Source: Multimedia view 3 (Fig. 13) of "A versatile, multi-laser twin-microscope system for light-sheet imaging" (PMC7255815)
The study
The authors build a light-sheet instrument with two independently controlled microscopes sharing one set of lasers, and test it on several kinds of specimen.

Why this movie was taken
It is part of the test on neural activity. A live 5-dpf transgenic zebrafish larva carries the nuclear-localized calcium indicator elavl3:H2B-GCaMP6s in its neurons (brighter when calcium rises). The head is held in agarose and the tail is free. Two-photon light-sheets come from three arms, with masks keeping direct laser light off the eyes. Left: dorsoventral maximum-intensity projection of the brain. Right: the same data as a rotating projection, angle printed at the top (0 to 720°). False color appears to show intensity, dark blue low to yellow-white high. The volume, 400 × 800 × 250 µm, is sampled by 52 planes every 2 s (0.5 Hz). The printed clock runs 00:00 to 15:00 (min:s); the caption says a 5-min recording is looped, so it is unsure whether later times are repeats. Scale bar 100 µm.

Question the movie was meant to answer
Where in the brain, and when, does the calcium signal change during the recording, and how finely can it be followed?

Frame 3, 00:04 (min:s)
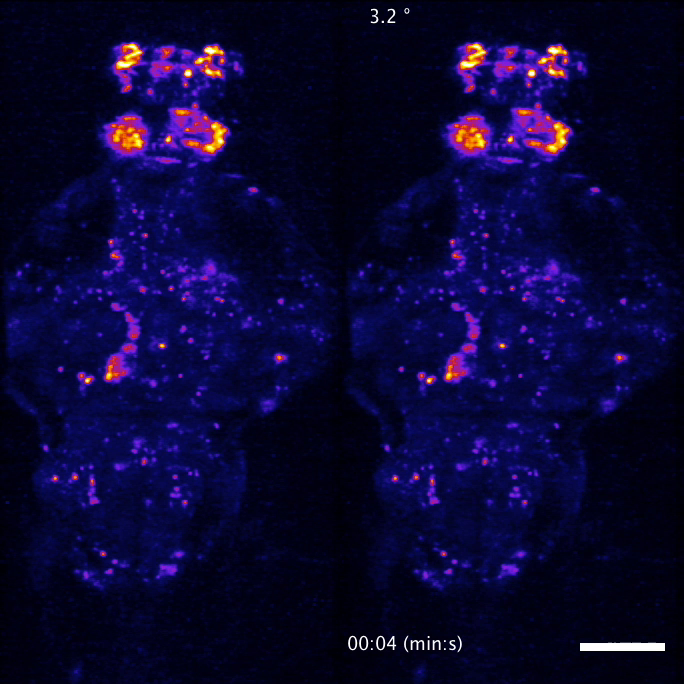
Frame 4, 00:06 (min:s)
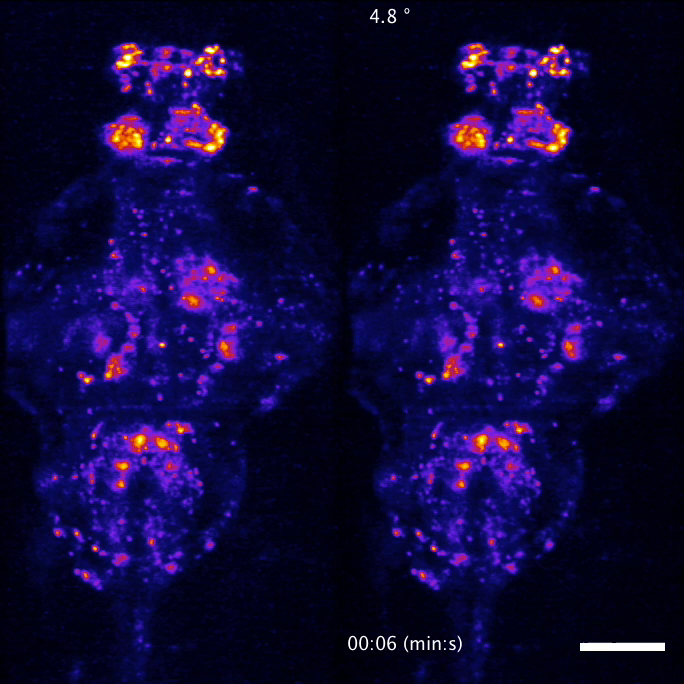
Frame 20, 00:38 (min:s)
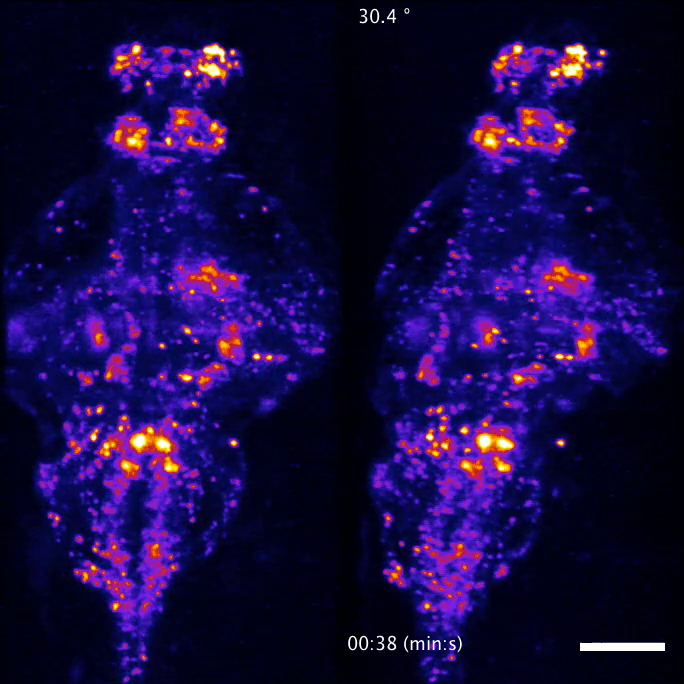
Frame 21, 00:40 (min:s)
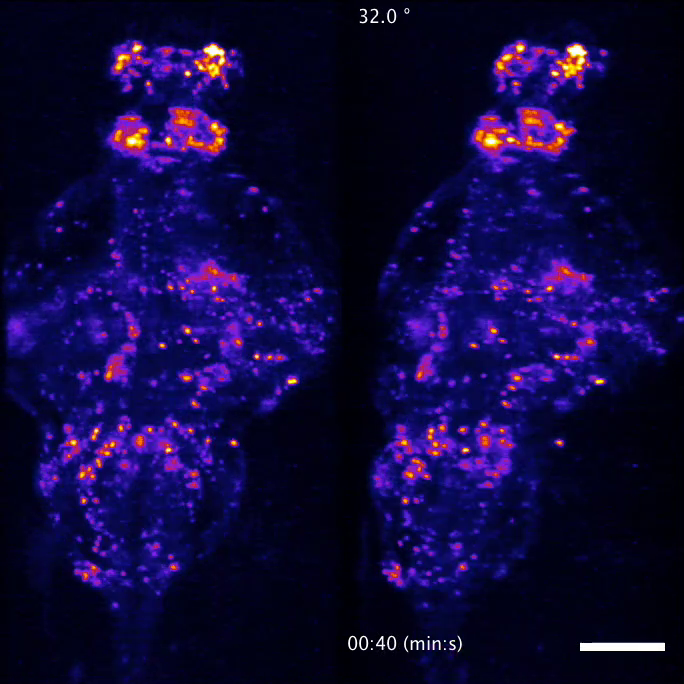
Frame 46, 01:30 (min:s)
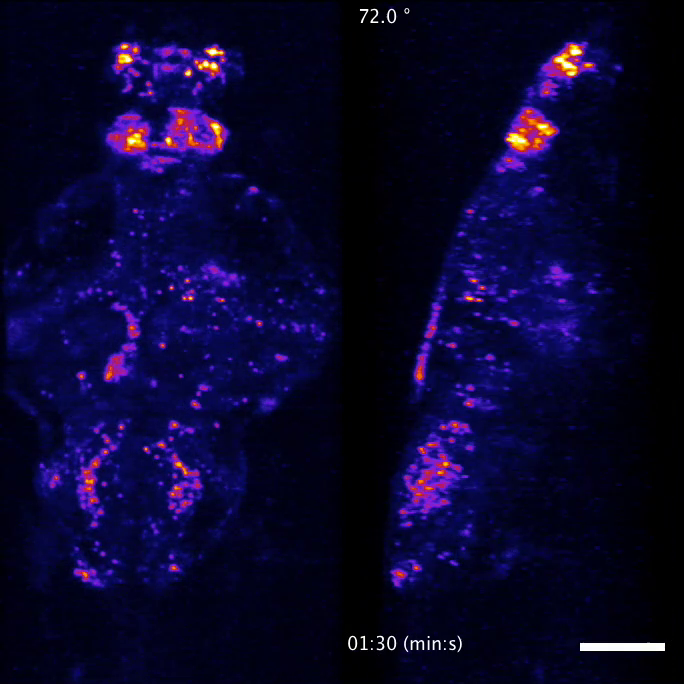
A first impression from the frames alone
One bout is followed by a lasting switch: curved columns quiet before it stay on for the remaining 4 min or more. Seen: in the only pre-bout volume (00:00) the columns are a few dim nuclei. They begin to light at 00:40 as the bout population falls, are strongest near 00:50, lose a third to a half by 01:30, then hold a fluctuating plateau to the end of the recording. The return at 05:00 to the sparse pre-bout pattern comes from the loop, so no recovery was recorded. Established: with a decay constant of about 3.5-4.1 s (PMC8154985), a plateau of minutes needs renewed firing. Inference: the bout, or whatever triggered it, may move the brain into a post-movement state such as quiescence or arousal, or the columns may be driven by continuing laser exposure. Only one bout and one pre-bout volume exist.

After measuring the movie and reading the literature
Hindbrain columns stay bright after brain-wide burst
In one zebrafish larva, two curved rows of hindbrain cells are dim in the single image before one brain-wide burst, brighten as it ends and stay brighter for over four minutes, but much of the brain also differs in that one image, so nothing shows the burst switched them on.

The test that would decide this, column traces around several bursts with long baselines, cannot be run here: the clip holds one fish, one burst and one volume before it. Frames 1-3 are the same volume.

What is seen is real. A brain-wide burst lights the hindbrain and spinal cord within two volumes and falls near 00:40. As it falls, two curved rows of nuclei flanking the hindbrain midline brighten, peak around 00:50-01:02 and stay visible to the end. The left column goes from 18.2 before to 58.9 at peak and averages 39.2 afterwards; the right goes 13.9, 43.9, 30.4. The summed columns exceed the first volume in 79 of 79 later volumes. The indicator decays in seconds, so the plateau probably reflects renewed firing.

'Switch' is too strong. The plateau fluctuates, with both sides correlated (r = 0.70), and sags. Rises about half as large as the burst-end rise happen later with no burst. Nuclei chosen on the first volume do not rise together: 13 of 27 exceed 1.5 times their starting level and 8 of 27 fall. My earlier, more uniform count used nuclei chosen on later frames and was biased.

The columns are not the special site either. In the first volume, 50 of 139 brain tiles lie outside their whole later range, 27 below, mostly across the hindbrain, and 23 above; ten later volumes give only 1 to 8. The whole brain was in a different condition at that moment. Whether the burst ended that condition, or it was already passing, is untested. Over a quarter of frame steps are duplicates, and at burst end the signal falls faster than the indicator should, so displayed time is approximate. The dimming at 05:00 is the loop.

The source paper describes none of this. Fig. 12a displays the columns, partly in yellow-green, suggesting weighting to about minutes 5-12 of 30, although brain-wide-type events occur near 5.5, 13, 25 and 29 min. Read by eye, that weakly opposes a rule for every burst. Tail flicks occur about nine times per five minutes, so the burst is no ordinary movement.

The nearest precedent is struggle-triggered activity of lateral medulla neurons lasting tens of seconds. Only a longer duration without a task is left as new. Minutes-long raised activity after this burst is likely (0.7); causation is unproven (0.25). The authors' 30-min recording, with its four events and tail record, could settle it.

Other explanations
(a) Unrepresentative single baseline: frame 1 is a lull or another brain state already present before the burst (about 0.35). FOR: n = 1; 50 of 139 tiles outside later range, in both directions. AGAINST: no comparable trough in 79 later volumes, so it would have to be a state not revisited.

(b) Slow drift, arousal or laser-driven change independent of the burst (about 0.25). FOR: an anterior region declines from 54.5 to 33.3 across the clip; Fig. 12c-d has several signals slightly raised at recording start. AGAINST: the rise is timed to burst offset, then declines. A laser-onset trigger for both burst and columns is not excluded, because the clip's place in the 30-min run is not stated.

(c) Display or splice artefact (about 0.1). FOR: duplicated volumes, abrupt 20-21 step, and a first volume that differs brain-wide. AGAINST: background unchanged (3.1 vs 3.0); anterior regions' pattern correlation between frames 1 and 4 (0.975, 0.948) is like neighbouring volumes, so frame 1 does not look spliced from far away; both columns fluctuate together for minutes.

(d) Slow calcium clearance only (under 0.05). Minutes at about half of peak against seconds of decay, with partial rebounds.

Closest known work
Nearest: PMC12265949 (opened). In larval zebrafish, struggles or futile swims trigger noradrenergic-astroglial signalling, then persistent activity of the swim-suppressing lateral medulla (L-MO) and passivity for tens of seconds. SAME: bilateral hindbrain activity that follows a vigorous event and outlasts it. DIFFERENT: tens of seconds (quantified over 0-60 s) against over 4 displayed minutes; virtual-reality futility; identified L-MO and manipulations. Nothing here identifies these columns as L-MO. LEFT AS NEW: only the longer duration and the absence of an imposed task, in 1 fish and 1 burst.

PMC12889612 (opened): futility-induced disengaged state for several tens of seconds; L-MO anticorrelated with swim vigour and spontaneously oscillating. Controlled task.

PMC13104814 (opened): low oxygen and swimming drive noradrenergic, astroglial and dorsal hindbrain (NTS) activity with fast and about 5-min slow components. Oxygen was manipulated.

PMC8154985 (opened): H2B-GCaMP6s decay 3.5-4.1 s; kinetics only.

PMC13384494 (abstract only), raphe-driven quiescence, and PMC13550772 (abstract only), post-ictal state: leads only.

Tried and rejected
A uniform switch of the column nuclei: not supported once nuclei are chosen on frame 1 (13 of 27 above 1.5x, 8 of 27 fall). My first count (24 of 32 above pre throughout) used nuclei chosen on later frames and is biased.

Columns as the special site: not supported; 50 of 139 tiles differ in frame 1.

Placing the clip in Fig. 12c by neuron positions: no match at the printed clock; a stretched clock is only a guess.

Long time gap at frames 20-21: the anterior regions' pattern correlation across the step (0.979, 0.936) is like one or two volumes, so not supported, though the hindbrain drop is too fast for the indicator.

Whole-image gain change: rejected; background 3.1 vs 3.0.

Recovery at 05:00: rejected as the loop.

Onset bleaching as sole cause: rejected; regions change in opposite directions.

L-MO, NTS or lateral-line identity: no atlas registration, left open.

